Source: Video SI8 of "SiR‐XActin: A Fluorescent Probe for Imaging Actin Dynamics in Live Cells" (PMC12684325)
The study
The authors make SiR-XActin, a far-red fluorescent small molecule derived from the natural product jasplakinolide that binds actin filaments (F-actin), and test how it labels actin in fixed and live cells compared with other actin probes.

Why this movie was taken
It belongs to the tests in live Cath.a-differentiated (CAD) cells, used because actin at their leading edge is fast and well documented. The cell appears to be a CAD cell expressing LifeAct-GFP, a genetically encoded F-actin marker, and also stained with SiR-XActin. Three panels show the same cell: SiR-XActin (blue, left), LifeAct-GFP (orange, middle) and the merge (right). The printed clock runs from 00:00 to 02:50, most likely minutes:seconds. No scale bar is visible in the supplied frames.

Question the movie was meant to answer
Which actin structures does each of the two labels show in the same living cell, and how do these structures behave over time?

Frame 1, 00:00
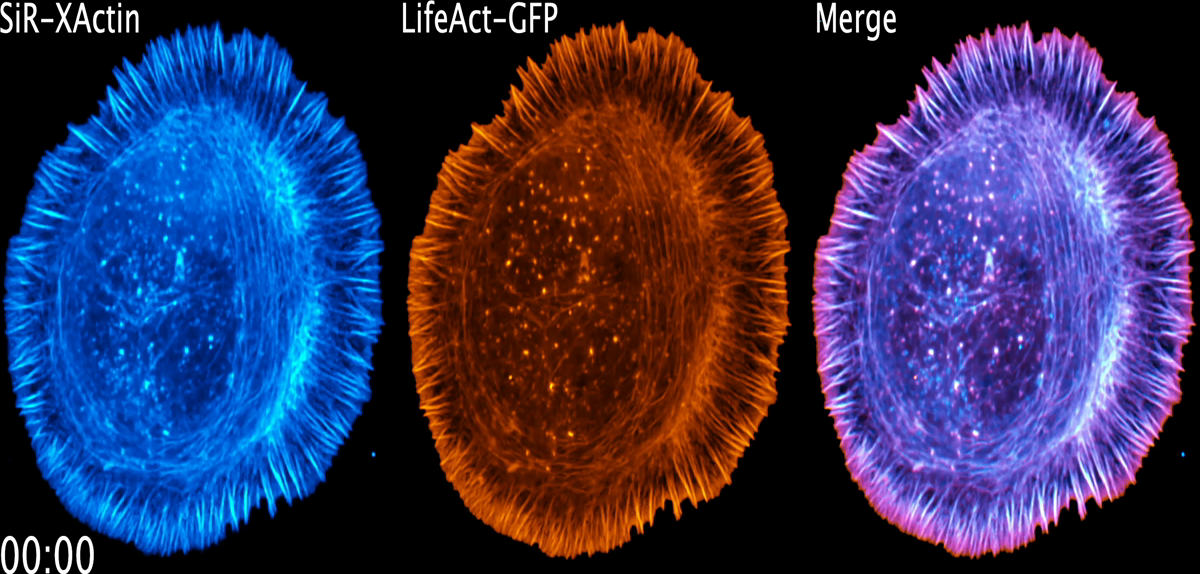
This is a spread CAD cell, probably lying flat on an adhesive substrate, with protrusive actin around its whole perimeter rather than a single front. In such lamellipodia, Arp2/3 branches new filaments at the membrane, while Ena/VASP proteins or formins elongate others that fascin bundles into microspikes. Polymerization pushing against the membrane and myosin II pulling from behind drive the network rearward, where cofilin helps disassemble it and surviving filaments join contractile arcs.

Both probes show this architecture: radial bundles cross the fringe, curved bundles run around the cell body, and puncta dot the centre. Many puncta carry both labels, so they are probably small actin assemblies, perhaps endocytic or adhesive. Some central spots are mainly SiR-XActin, possibly dye held in endosomes.

The probes differ in balance. LifeAct-GFP dominates at the outermost rim, where filaments should be youngest, whereas SiR-XActin is relatively stronger where the fringe meets the arcs, especially along one flank. LifeAct exchanges quickly, so slower SiR-XActin binding to filaments as they age and move inward could explain this, though differing display scaling could exaggerate it. The movie can now test whether the fringe keeps flowing and turning over, since jasplakinolide itself stabilizes filaments.

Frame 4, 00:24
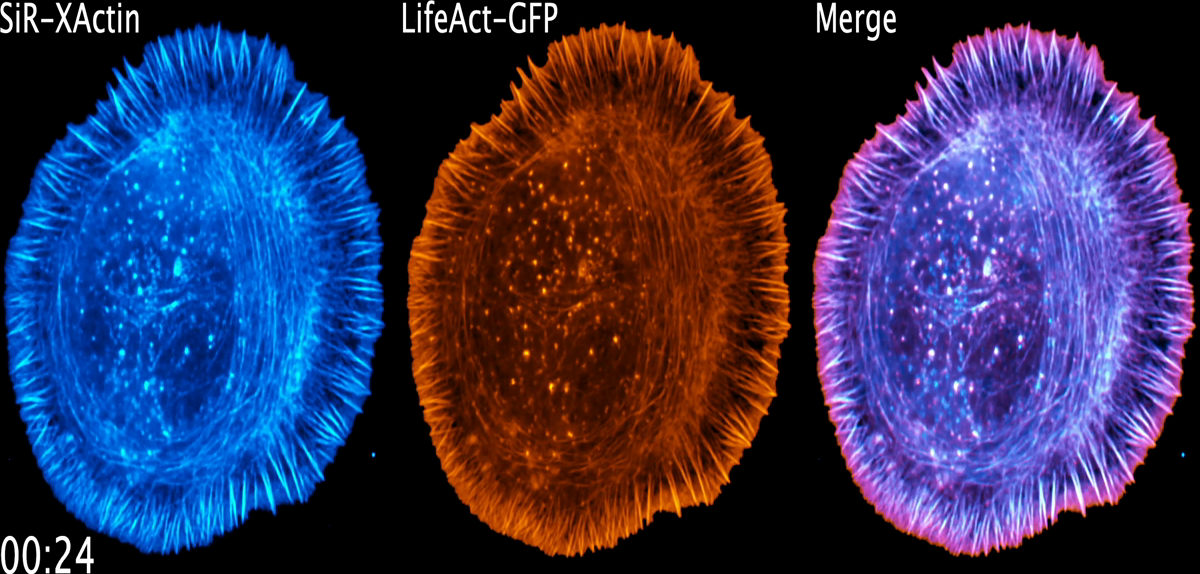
The cell is running a continuous actin treadmill around its whole margin while keeping its overall shape. Texture in both probes moves inward through the fringe at roughly a third of the fringe's width per minute and slows to under half that speed near the arcs. Because the edge hardly moves meanwhile, assembly at the membrane must nearly equal this retrograde flow. At the ragged notch low on one flank, the margin between protruding bundles fills in, probably as branched lamellipodial actin advances there.

The dense band at the base of the fringe on that flank loosens and dims in both probes. Flow converges there and should pile actin up, so disassembly, perhaps by cofilin, probably outpaces delivery. LifeAct-GFP fades sooner than SiR-XActin, which could mean slower dye release, although display scaling can exaggerate it.

In the centre, puncta brighten in both labels, through new F-actin or a slight focus change. The dye has not frozen the network, though slowing cannot be excluded without an unstained cell.

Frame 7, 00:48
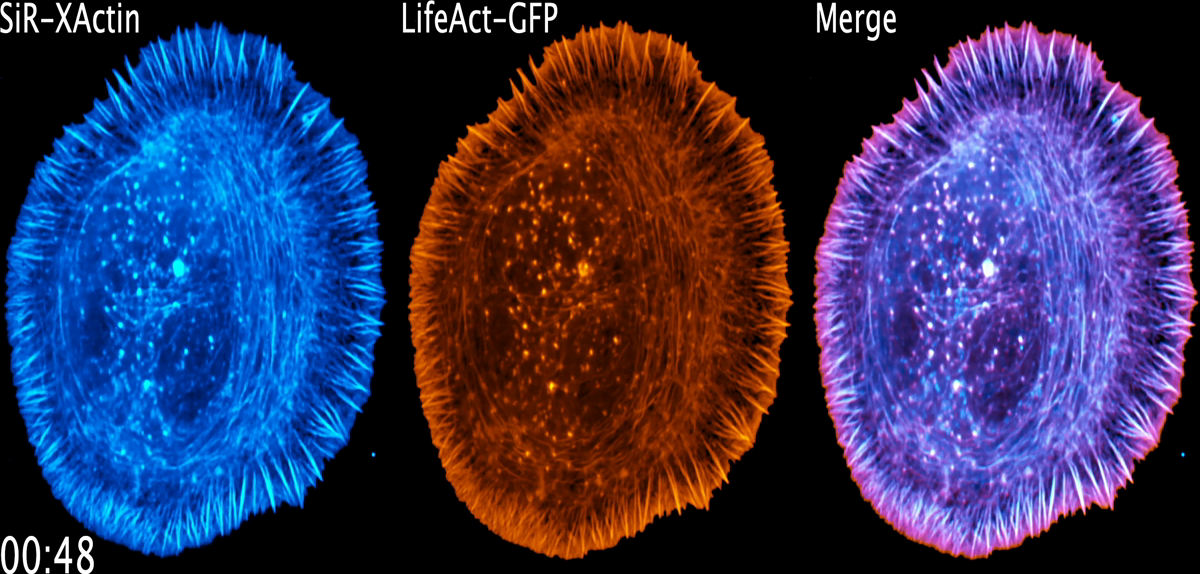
The cell keeps its outline while actin behind its lamellipodium continues to flow inward and be dismantled. Retrograde flow is still clear in both probes but slightly slower than before. The edge scarcely shifts, so assembly at the rim must have eased by about the same amount.

On the flank discussed earlier, the dense band at the fringe base keeps thinning, leaving separate arcs in a looser mesh. SiR-XActin falls along with LifeAct-GFP, so dye-bound filaments there are still disassembled or carried inward. Cofilin severing and myosin II sorting filaments into arcs are both plausible, but neither is labelled.

In the centre, one actin cluster brightens and becomes more compact in both probes, most steeply between 00:32 and 00:40. The shared rise suggests new or condensed F-actin rather than trapped dye alone, perhaps on an endomembrane or a ventral adhesion. Movement into the focal plane is another possibility, although its neighbours change much less over this interval.

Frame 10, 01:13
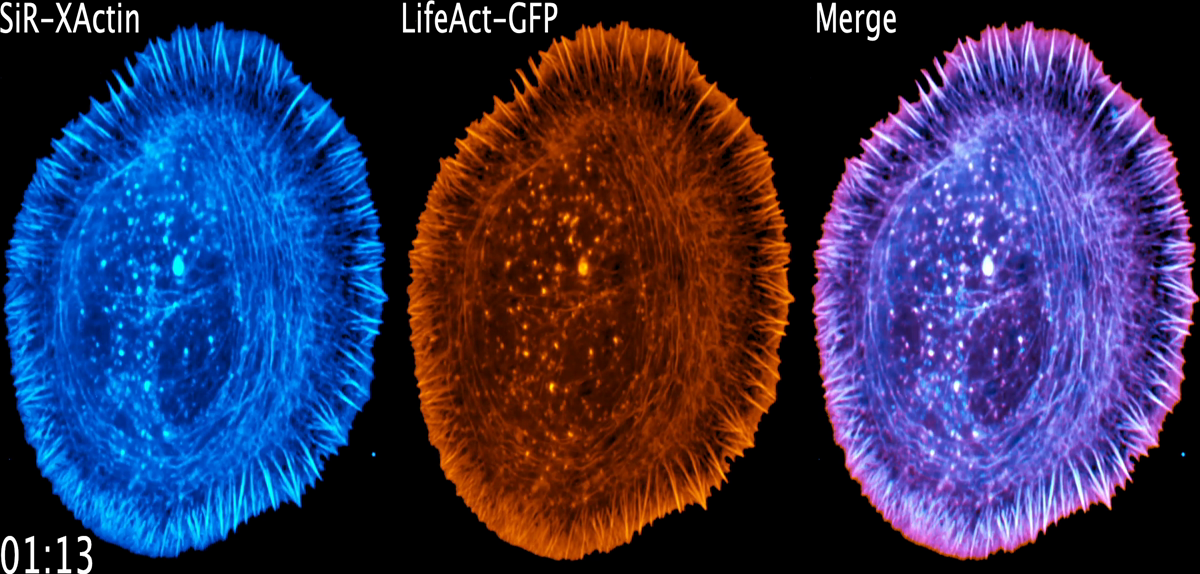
The cell keeps adding F-actin to the central cluster while its peripheral treadmill slows. The cluster's total signal rises gradually in both probes. SiR-XActin is already saturated in much of it on the display, so how the two labels compare there is uncertain. Its position barely shifts, favouring local assembly or compaction, perhaps Arp2/3-driven on a membrane, though focus or small assemblies merging could contribute. Many neighbouring puncta hold their positions, which favours anchored ventral structures over freely moving vesicles; stalled endocytic sites remain possible.

A long curved strand now crosses the sparse central patch, visible from 00:56 and clear by 01:04. It may be newly assembled or drawn in from the neighbouring arcs.

Retrograde flow in the fringe has fallen to about two-thirds of its starting speed, in both probes, with the edge almost still. Rim assembly has therefore weakened too. Myosin, substrate coupling, light stress or filament stabilization by dye could all contribute. On the loosening flank, one group of radial bundles leans together into a pointed tip by 01:13, probably joined by fascin, while the arcs behind persist.

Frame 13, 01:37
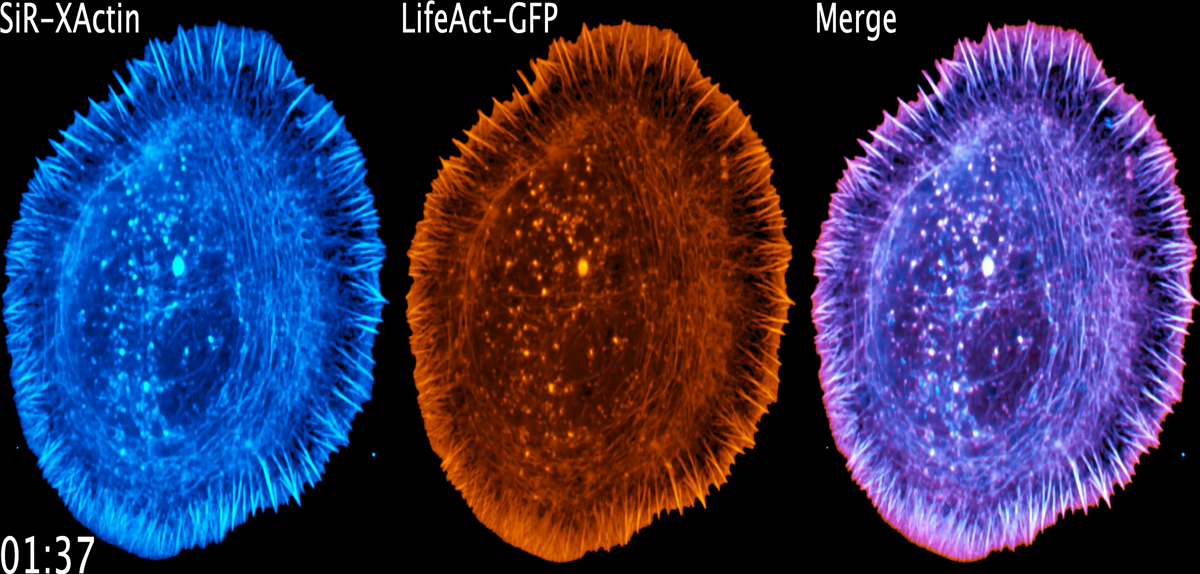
The cell is compacting actin along the inner arc opposite the loosened flank, while its bright central cluster reaches a maximum. The arc brightens in both probes, most abruptly between 01:29 and 01:37; myosin II gathering filaments is a likely cause, but it is not labelled. The cluster gains signal until 01:21 to 01:29 and then levels off in place, so its F-actin gain and loss are probably close to balanced.

The long curved strand across the sparse patch becomes more continuous and is joined by finer ones, clearest with SiR-XActin. Filaments may be assembling or being gathered from the arcs; a slight focus shift could also help reveal them.

Retrograde flow continues at about two-thirds of its starting speed. Gaps at the fringe base on the loosened flank widen, so mesh is lost there faster than the rim replaces it. Around much of the margin, bundle tips begin to stand out as teeth, including at the former notch, suggesting that the branched edge between bundles is advancing less than the bundles. The pole beside the notch keeps a smoother, dense lamellipodium and creeps outward.

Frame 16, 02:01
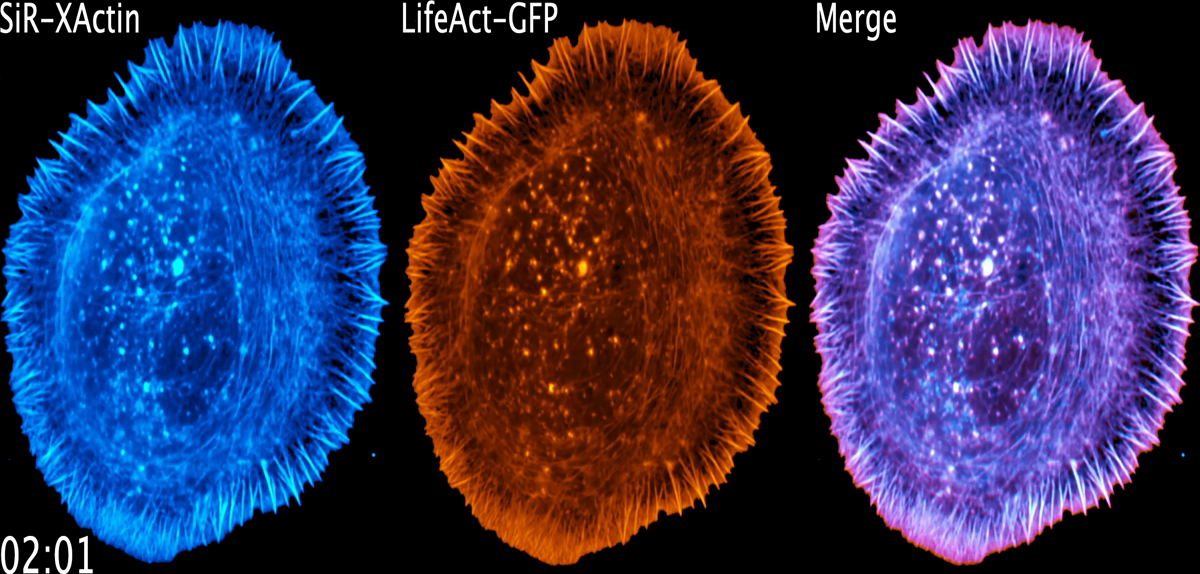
The cell is letting its central strands thin while actin puncta around the cluster brighten. The long curved strand weakens at 01:53 but part of it is still visible at 02:01, and a short oblique pair beside the arcs remains, so clearance is partial. Disassembly or a slight focus shift would fit. The cluster stays in place and shrinks slightly in both probes as nearby puncta gain signal; F-actin may be redistributing locally, but nothing here traces it.

The opposite inner arc brightens a little more in both labels, consistent with continued compaction.

Retrograde flow drops to just over half its starting speed, while the outline barely moves apart from the slowly advancing pole. Rim assembly has therefore declined as well. At the fringe base, one LifeAct-rich patch fades while others appear nearby; LifeAct's fast exchange could report such assemblies before much dye binds, though membrane folds could look similar. A nearby SiR-XActin-rich clump, perhaps trapped dye, moves inward mostly by 01:53, faster than the surrounding network, so simple passive carriage by the flow does not explain it well.

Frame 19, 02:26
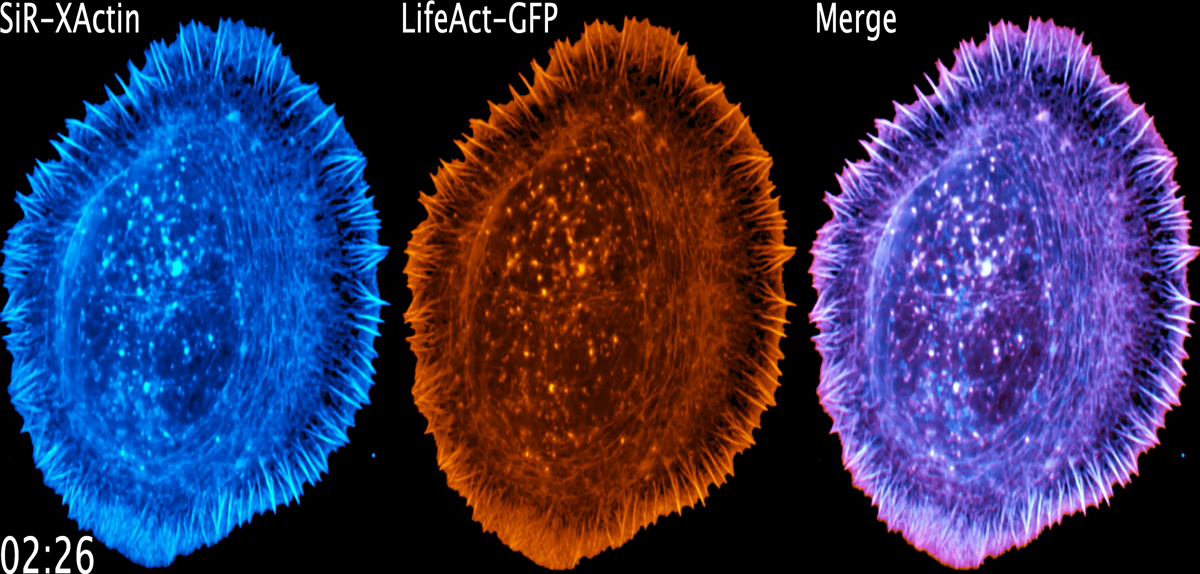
The cell is gathering its radial bundles into converging groups while the network behind them opens. On the loosened flank, another group draws together at its tips and by 02:18 shares a pointed protrusion beside the one already formed, as dark gaps widen at the fringe base. Tips sliding along the membrane and fascin zippering could merge the bundles. Retrograde flow is now about half its starting speed, so less fresh branched actin feeds the space between bundles, while cofilin and myosin II may still be clearing old mesh. Both probes show this, so stained bundles can still be repositioned.

In the centre, the bright cluster stays in place and loses LifeAct-GFP; its brightest SiR-XActin area shrinks as well, suggesting a net loss of F-actin. Puncta around it keep brightening in both probes, so bleaching alone would not explain the loss.

The SiR-XActin-rich clump creeps a little farther inward, mainly after 02:18. One LifeAct-rich patch fades while another persists throughout, so not all of these patches are short-lived.

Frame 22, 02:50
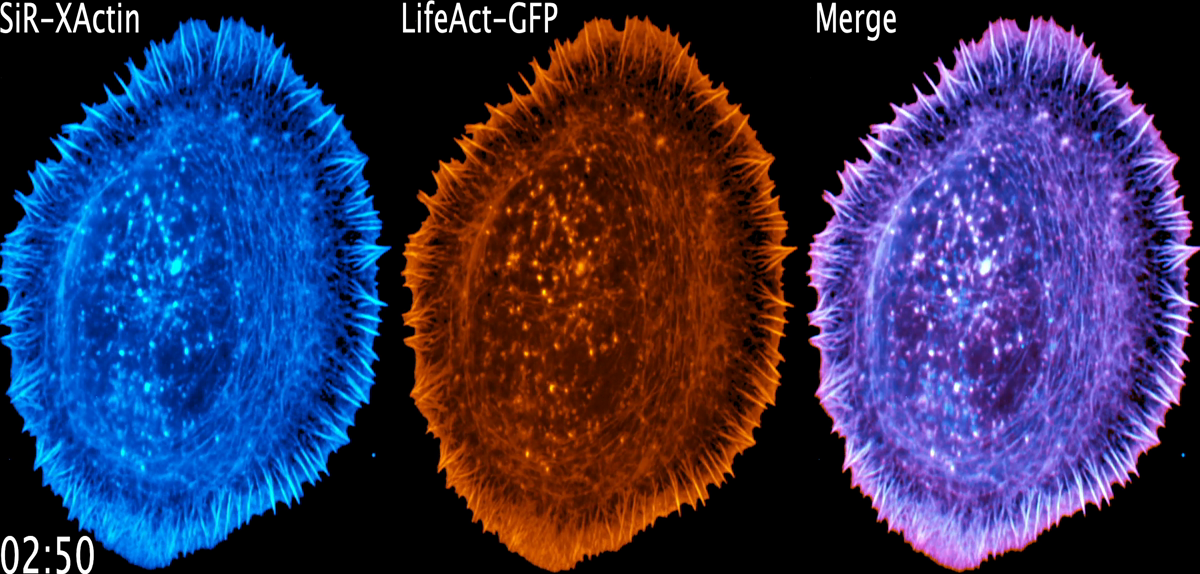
The cell keeps its converged radial bundles together while actin between them keeps thinning and its treadmill slows further. On the loosened flank, the star-like groups hold their shared pointed tips as dark gaps deepen around their bases. Fascin crosslinking could preserve these bundles while cofilin removes less-protected mesh. Retrograde flow is now about 40 percent of its starting speed in both probes. The margin has not retracted, so rim assembly has fallen in step with the flow; the exception is one pole, where a dense lamellipodium has crept outward.

In the centre, the oblique strands beside the arcs persist, and short strands seem to link some puncta into chains. The bright cluster remains saturated at its core in the SiR-XActin display, so its smaller LifeAct-GFP signal alone cannot show that dye is being retained.

The opposite inner arc stays bright, so its compaction has held. Of the LifeAct-rich patches, the persistent one dims while a neighbour brightens. Both probes thus report an actin network that is still moving, but more slowly than when the movie began.

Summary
The spread CAD cell maintains a lamellipodial fringe with radial bundles, arcs around the cell body and many central puncta. Actin flows continuously inward through the fringe in both probes and slows near the arcs. This flow falls from roughly a third of the fringe width per minute to about 40 percent of that speed over 170 seconds. The outline changes little apart from one pole that creeps outward, so assembly at the rim must have fallen nearly in step. The molecules involved were not labelled.

Between 00:00 and 00:48, the dense band at the fringe base on one flank loosens into arcs and mesh. A central cluster gains F-actin signal gradually until about 01:21 to 01:29, then shrinks, while puncta around it brighten. A long central strand appears around 00:56, is clearest at 01:21 to 01:37 and fades from 01:53. The opposite inner arc brightens, most sharply by 01:37, and stays bright. Radial bundles converge on pointed tips, one group by 01:13 and another by 02:18, as gaps open behind them and the margin becomes more serrated.

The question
Largely answered for structures. Both probes show radial bundles, arcs, central strands and many puncta (00:00). LifeAct-GFP is relatively stronger at the outermost rim and in some fringe-base patches, whereas SiR-XActin is relatively stronger in inner arcs and some central spots. This fits LifeAct's exchange within about half a second; the related dye SiR-actin was largely excluded from lamellipodia in another study [PMC10976963], but SiR-XActin clearly labels the bundles here. Both probes report the same flow and the same slowing, so stained actin remains dynamic. The movie cannot show whether SiR-XActin slows turnover, because there is no unstained cell. Display scaling and SiR-XActin saturation in the cluster limit intensity comparisons, and LifeAct has its own binding bias.

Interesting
Retrograde flow more than halves, bundles outlast the mesh between them, and gaps open. In growth cones, jasplakinolide makes flow decay with a time constant near 3 minutes and strips actin between bundles, but the edge retracts and filaments accumulate farther back [PMC3281045]; here the edge holds and the fringe base thins. In a companion movie, another SiR-XActin CAD cell also slows by about half in 3 minutes, and a SPY650-FastAct cell by about a quarter. The slowing is clear; dye, light stress or natural drift could cause it. Compare LifeAct-only, dye-only and low-light cells, with dye dose and light dose varied separately.

The cluster grows and then shrinks in both probes while surrounding puncta brighten. Local redistribution of actin is possible, but a focus change is not excluded. Test with tagged actin, FRAP and unsaturated z-stacks.

Many central puncta hold position while nearby strands come and go, and some seem linked into chains. They may be anchored ventral structures that organize filaments. Their stability is fairly clear, the linkage tentative. Test with TIRF imaging of cortactin, clathrin and paxillin, and with Arp2/3 inhibition.

